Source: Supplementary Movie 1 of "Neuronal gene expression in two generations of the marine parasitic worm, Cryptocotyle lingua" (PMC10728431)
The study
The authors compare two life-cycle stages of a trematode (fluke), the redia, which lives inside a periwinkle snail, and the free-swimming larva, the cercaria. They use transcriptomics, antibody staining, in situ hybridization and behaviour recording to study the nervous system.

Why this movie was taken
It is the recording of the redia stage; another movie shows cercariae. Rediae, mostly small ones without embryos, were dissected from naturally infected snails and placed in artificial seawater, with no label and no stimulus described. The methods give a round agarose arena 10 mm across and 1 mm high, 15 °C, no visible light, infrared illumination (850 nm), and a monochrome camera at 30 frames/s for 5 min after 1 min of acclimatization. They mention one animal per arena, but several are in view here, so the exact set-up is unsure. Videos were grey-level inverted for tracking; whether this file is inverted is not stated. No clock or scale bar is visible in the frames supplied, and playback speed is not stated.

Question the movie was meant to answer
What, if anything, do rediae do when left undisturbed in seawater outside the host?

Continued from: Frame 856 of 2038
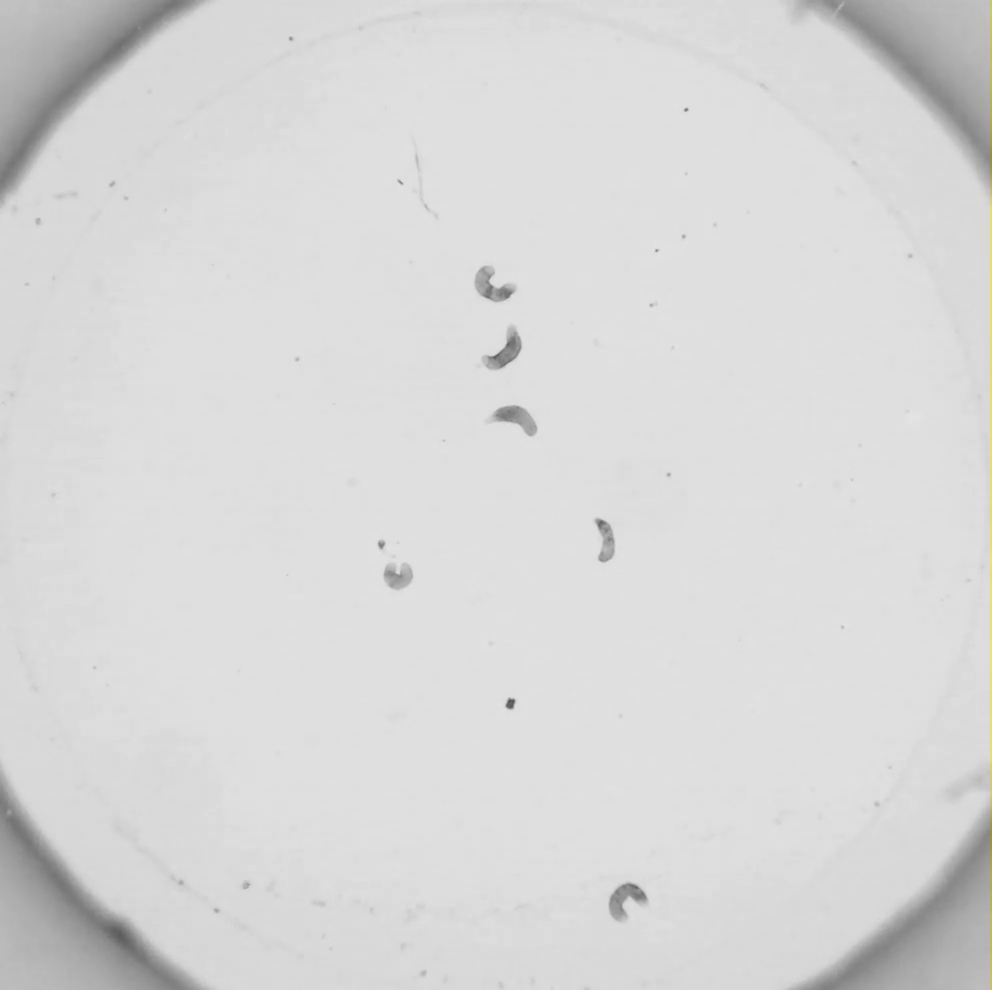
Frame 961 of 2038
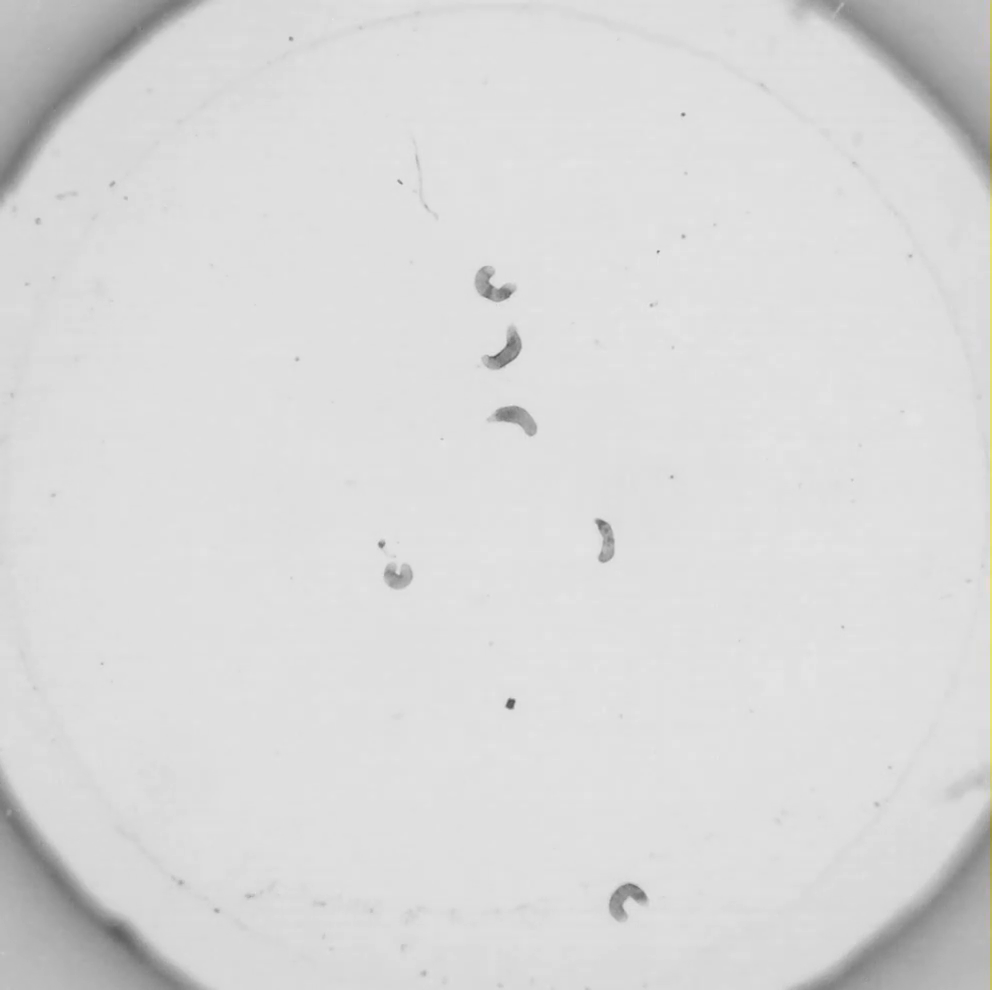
The rediae continue to rest: all six keep their place and general bend, none extends a tip, and the three most strongly curved animals hold the gap between their ends. At the recorded 30 frames/s this would be 3.5 seconds, so a brief bend would probably have shown. The outlines again fit either a passive resting curve or steady longitudinal-muscle tone, and offer no sign of rhythmic body-wall contraction.

A few free specks creep by small amounts, probably in weak, uneven water movement, without carrying the rediae along. The tailed body beside the tightly curled animal stays in place with its tail still, so nothing suggests a pharyngeal feeding current. Long rests between brief turns fit an inactive cercaria better than debris that drifts with the water.

The small swimmer near the arena edge keeps changing outline and moves back and forth, but ends only slightly displaced.

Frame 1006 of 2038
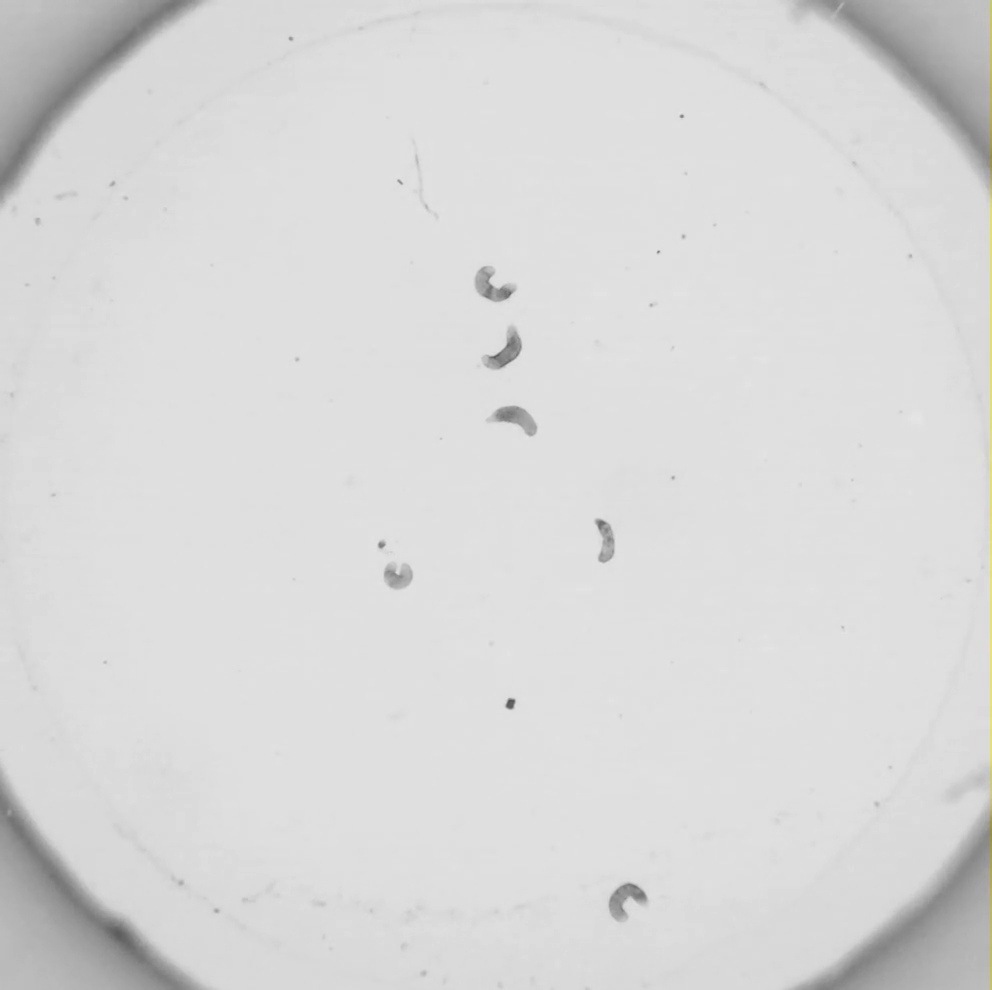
The rediae stay quiescent: all six keep their place, heading and bend, and the three most curled animals neither open nor close the gap between their ends. Slight differences in their internal shading are no larger than the flicker, so I see no sign of the body wall squeezing its contents. The tailed body beside the tightly curled redia also rests, again giving no sign of pharyngeal suction, while a few free specks creep very slightly.

This interval lasts 1.5 seconds at 30 frames/s, but my earlier durations may be too short: 2038 frames would cover only about 68 seconds, so the file is either an excerpt or a sped-up version of the five-minute recording. If it is sped up, the animals have held these postures for longer than I stated, and the slow posture changes seen earlier are slower still. Probably the rediae simply rest without host tissue to probe, although injury or chilling could also suppress movement.

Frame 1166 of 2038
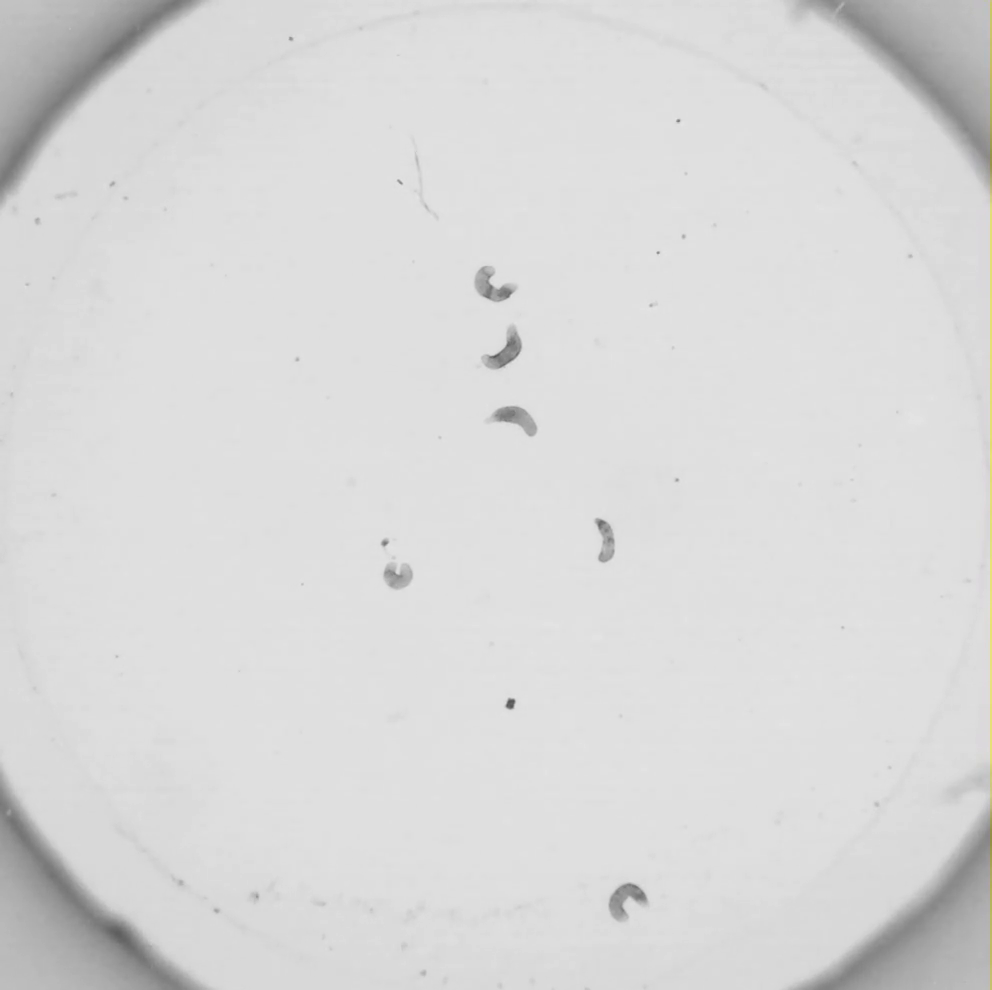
The rediae stay quiescent through these 160 frames: all six keep their place, heading and general bend, and none probes. This lasts 5.3 seconds at 30 frames/s, or about 24 seconds if the file compresses the whole five minutes. The third redia's pale tip may reach very slightly further, as a weak squeeze of circular muscle could cause, but the difference is at the flicker limit and I do not count it as an extension. The second redia's lower end turns inward by about half a degree, continuing the slow drift in its posture.

The tailed body beside the tightly curled redia creeps slightly closer to that animal, with its thin tail reaching toward the end of one arm. Free specks far from any redia drift as far or further, so uneven water movement could explain this without pharyngeal suction. The rediae are not carried along, which still fits settled or lightly adhering bodies. Whether their muscles are relaxed or holding tone remains open.

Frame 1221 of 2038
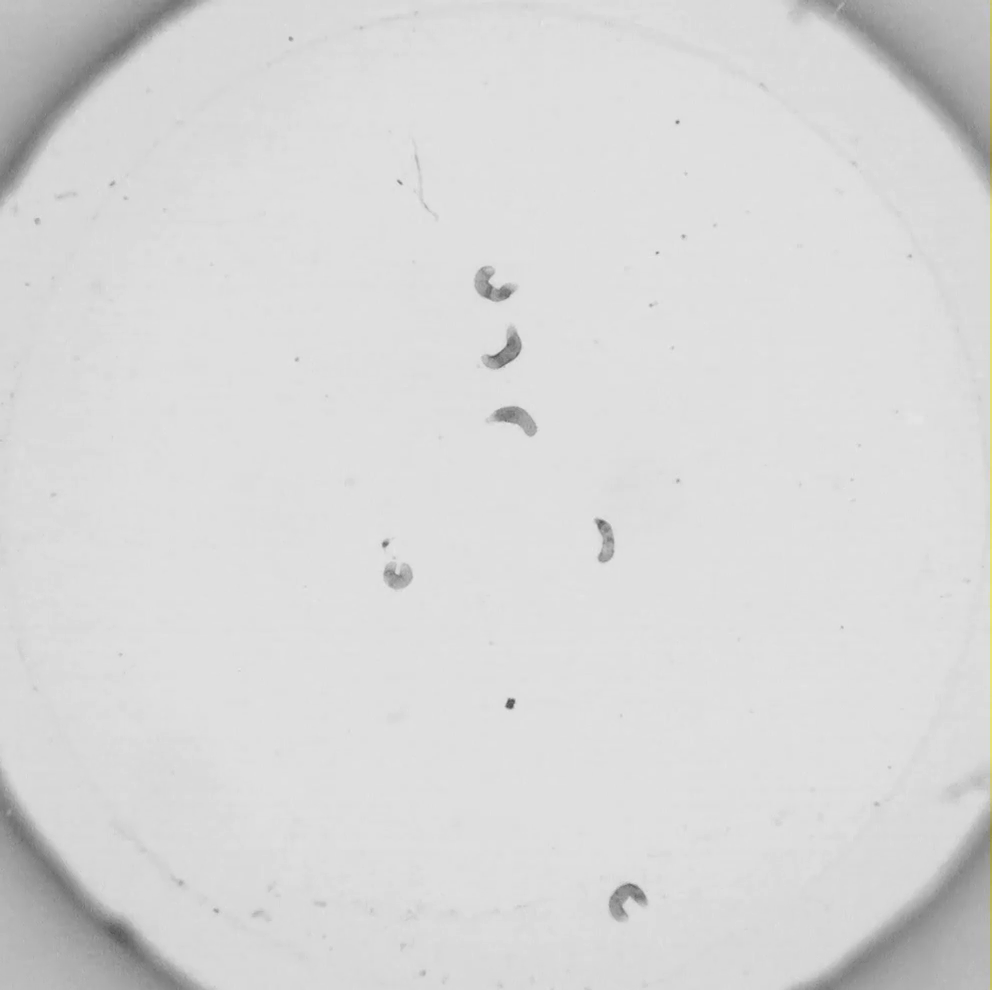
The rediae remain quiescent: all six keep their place, heading and bend, and the three most curled animals neither open nor close. The pale tip of the third redia reaches no further, so the doubtful lengthening I mentioned last time does not develop into an extension. This interval covers about 1.8 seconds at 30 frames/s, or about 8 seconds if the file compresses the full five minutes. It again shows no bending or probing, but it does not tell relaxed muscle from steady tone.

The tailed body beside the tightly curled redia stays essentially in place, so there is still no sign of pharyngeal suction, while isolated specks elsewhere creep slightly.

The small swimmer near the arena edge alternates between compact and drawn-out, several times within a few frames, with little net travel. In the companion recording, active cercariae also change outline from frame to frame as the tail beats, so this fits a larva beating its tail almost on the spot better than tumbling debris.

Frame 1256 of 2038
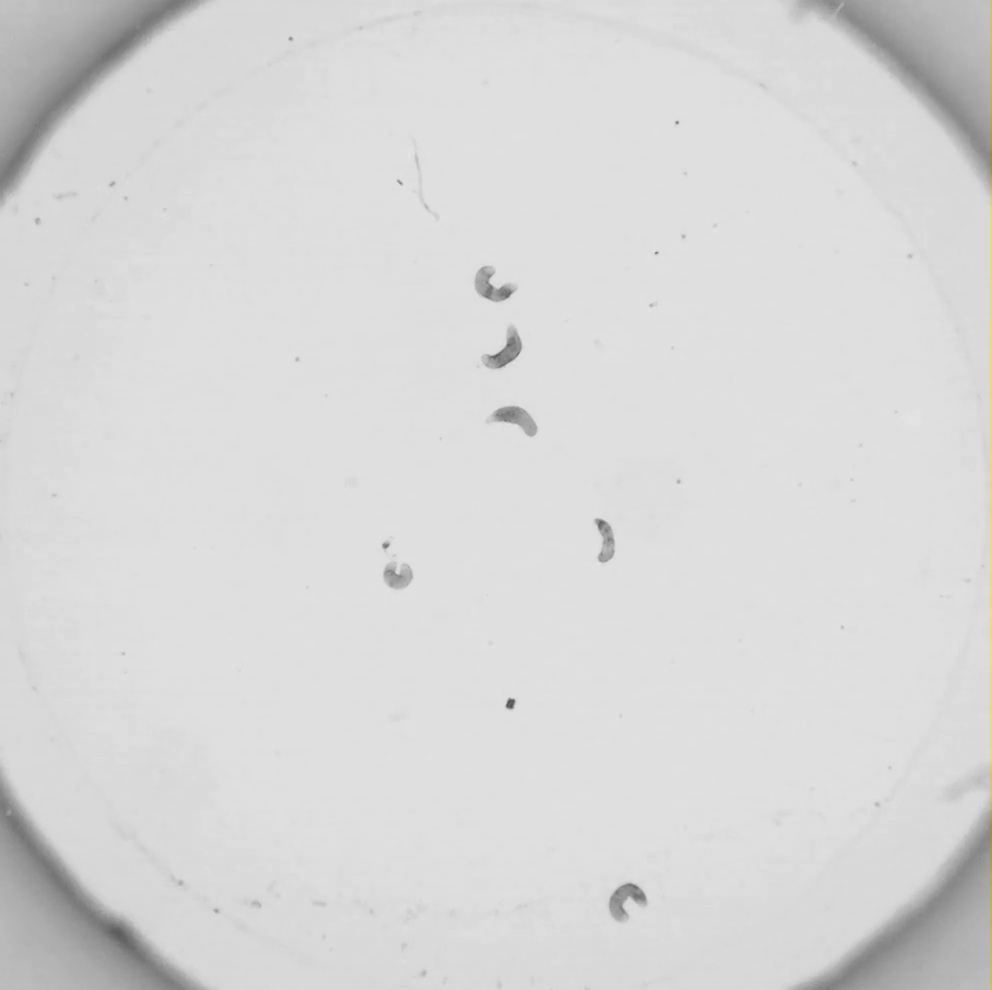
The rediae stay quiescent: all six keep their place, heading and bend, with no probing tip and no change in the gaps of the three most curled animals. This interval covers about 1.2 seconds at 30 frames/s, or about 5 seconds if the file compresses the full recording, so it mainly rules out another twitch or quick bend. The tailed body beside the tightly curled redia barely shifts, and its tail stays outside the gap, giving no sign of a pharyngeal current.

The small swimmer near the arena edge becomes compact early, spreads briefly, then turns compact again, while moving only a fraction of a redia's length. Neighbouring specks stay nearly still, so repeated changes of outline at this pace favour a living larva beating or bending its tail over passively drifting debris. Its activity shows that the seawater supports movement, but that says little about why the rediae themselves are still.

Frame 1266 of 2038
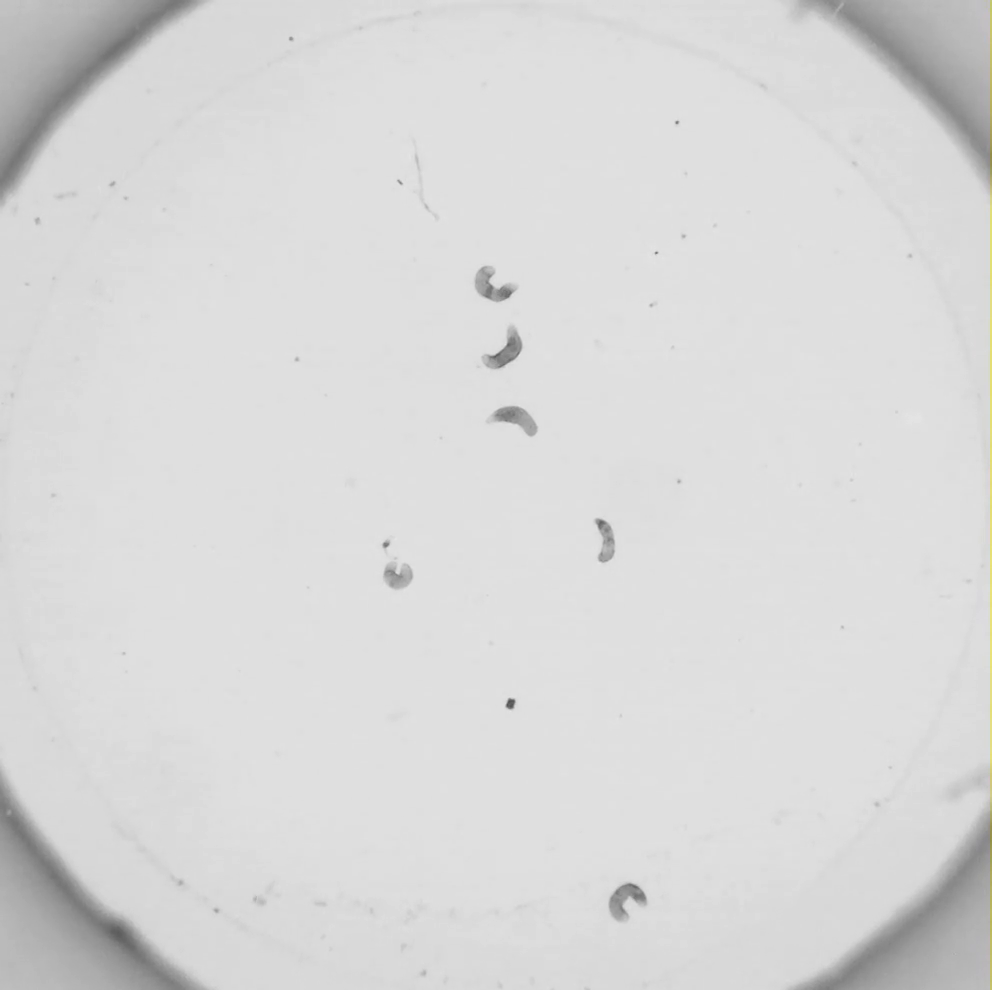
The rediae stay quiescent: all six keep their place and bend, and the tightly curled animal's gap does not change. Ten frames cover about a third of a second at 30 frames/s, or about 1.5 seconds if the file compresses the full recording, so this excludes little more than a brisk twitch.

The tailed body beside the curled redia rests with its thin, curved tail ending close to one of the redia's arms. The tail belongs to that small body and has turned with it before, so it is not a tether to the redia, and the larva lies there without being pulled in.

The small swimmer near the arena edge tilts and lengthens within the first five frames, then looks paler and more spread, while neighbouring specks hold still. A faint fleck beside it was already present, so the spread outline may partly be two objects seen together, but turning or tail bending by a small larva remains the likelier reading.

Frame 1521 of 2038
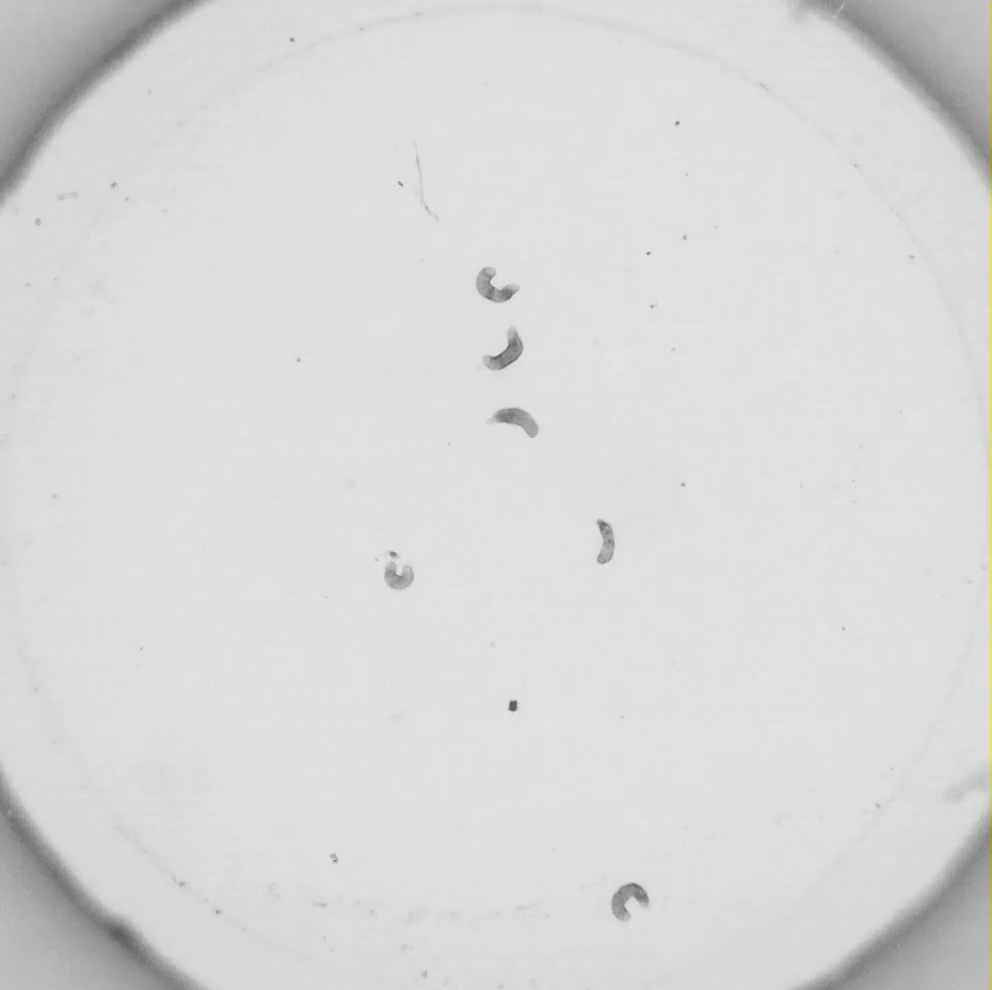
The rediae do not crawl or probe through this long gap, 8.5 seconds at 30 frames/s or about 38 seconds if the file compresses the full recording. Partway through, arena marks, free specks and animals all shift together, as if the dish were nudged. The redia nearest the centre of the right-hand side turns by about five degrees without changing its own bend, and the edge animal is displaced a little more than the marks around it. An inert dark speck rotates even more, so these turns are probably passive, and show that the rediae are not firmly stuck down. The curled animal's gap opens slightly.

The tailed body beside the tightly curled redia first swings its tail to the other side, then moves up to the end of one arm as the dish shifts. The turn was probably its own, while the approach may have been passive, and nothing enters the gap.

The small swimmer near the arena edge first drifts outward, then travels nearly two redia lengths inward, covering more than a length in one fast run, far outpacing nearby specks.

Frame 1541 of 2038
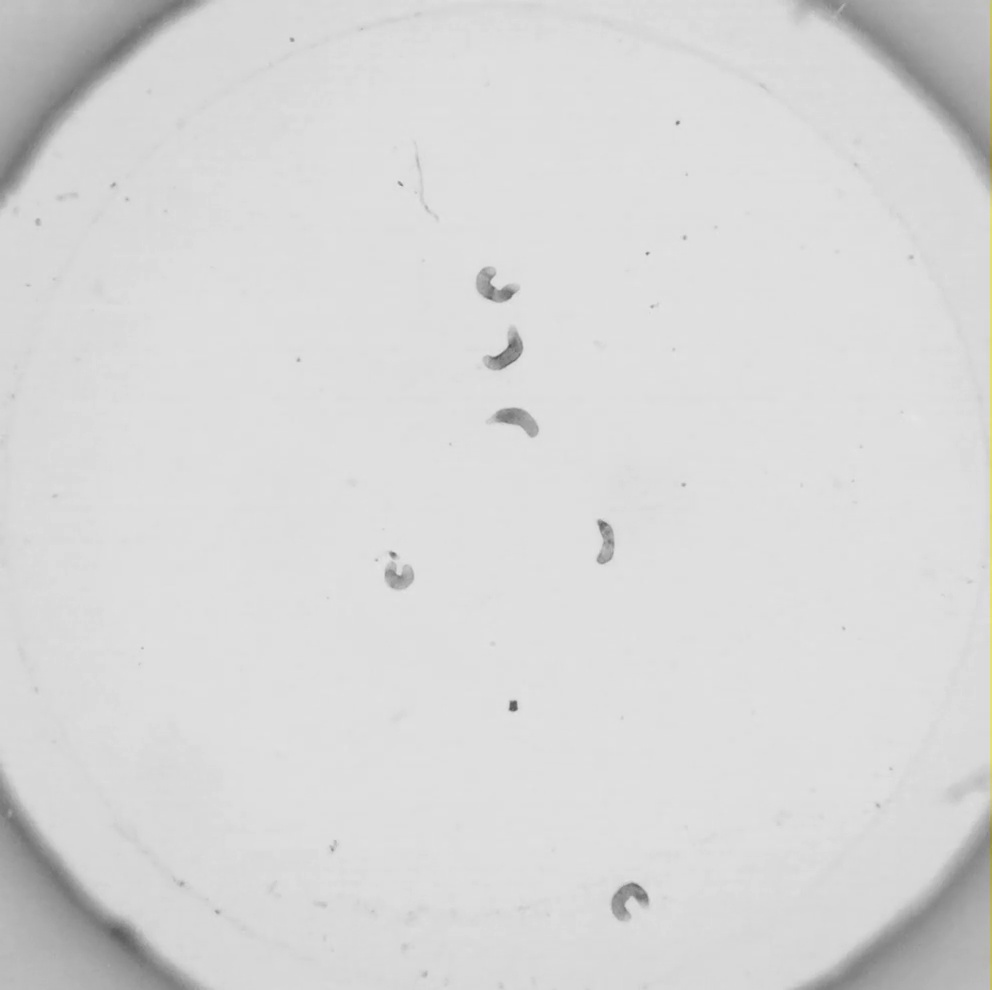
The rediae stay quiescent: all six keep their place, heading and bend, and no tip stretches or probes. Twenty frames cover about 0.7 seconds at 30 frames/s, or about 3 seconds if the file compresses the full recording, so this rules out a twitch but does not separate steady muscle tone from a relaxed resting curve. The tailed body rests at the mouth of the tightly curled redia's gap and does not enter, so its earlier approach does not look like pharyngeal suction.

The small swimmer near the arena edge shifts inward, slips back slightly, then moves inward again, covering about a quarter of a redia's length. Meanwhile it alternates several times between compact and faint, spread or bent outlines, while nearby specks barely move. Repeated reshaping with stepwise travel suits a tailed larva beating or flexing better than passive debris. Its activity contrasts with the rediae's stillness in the same seawater.

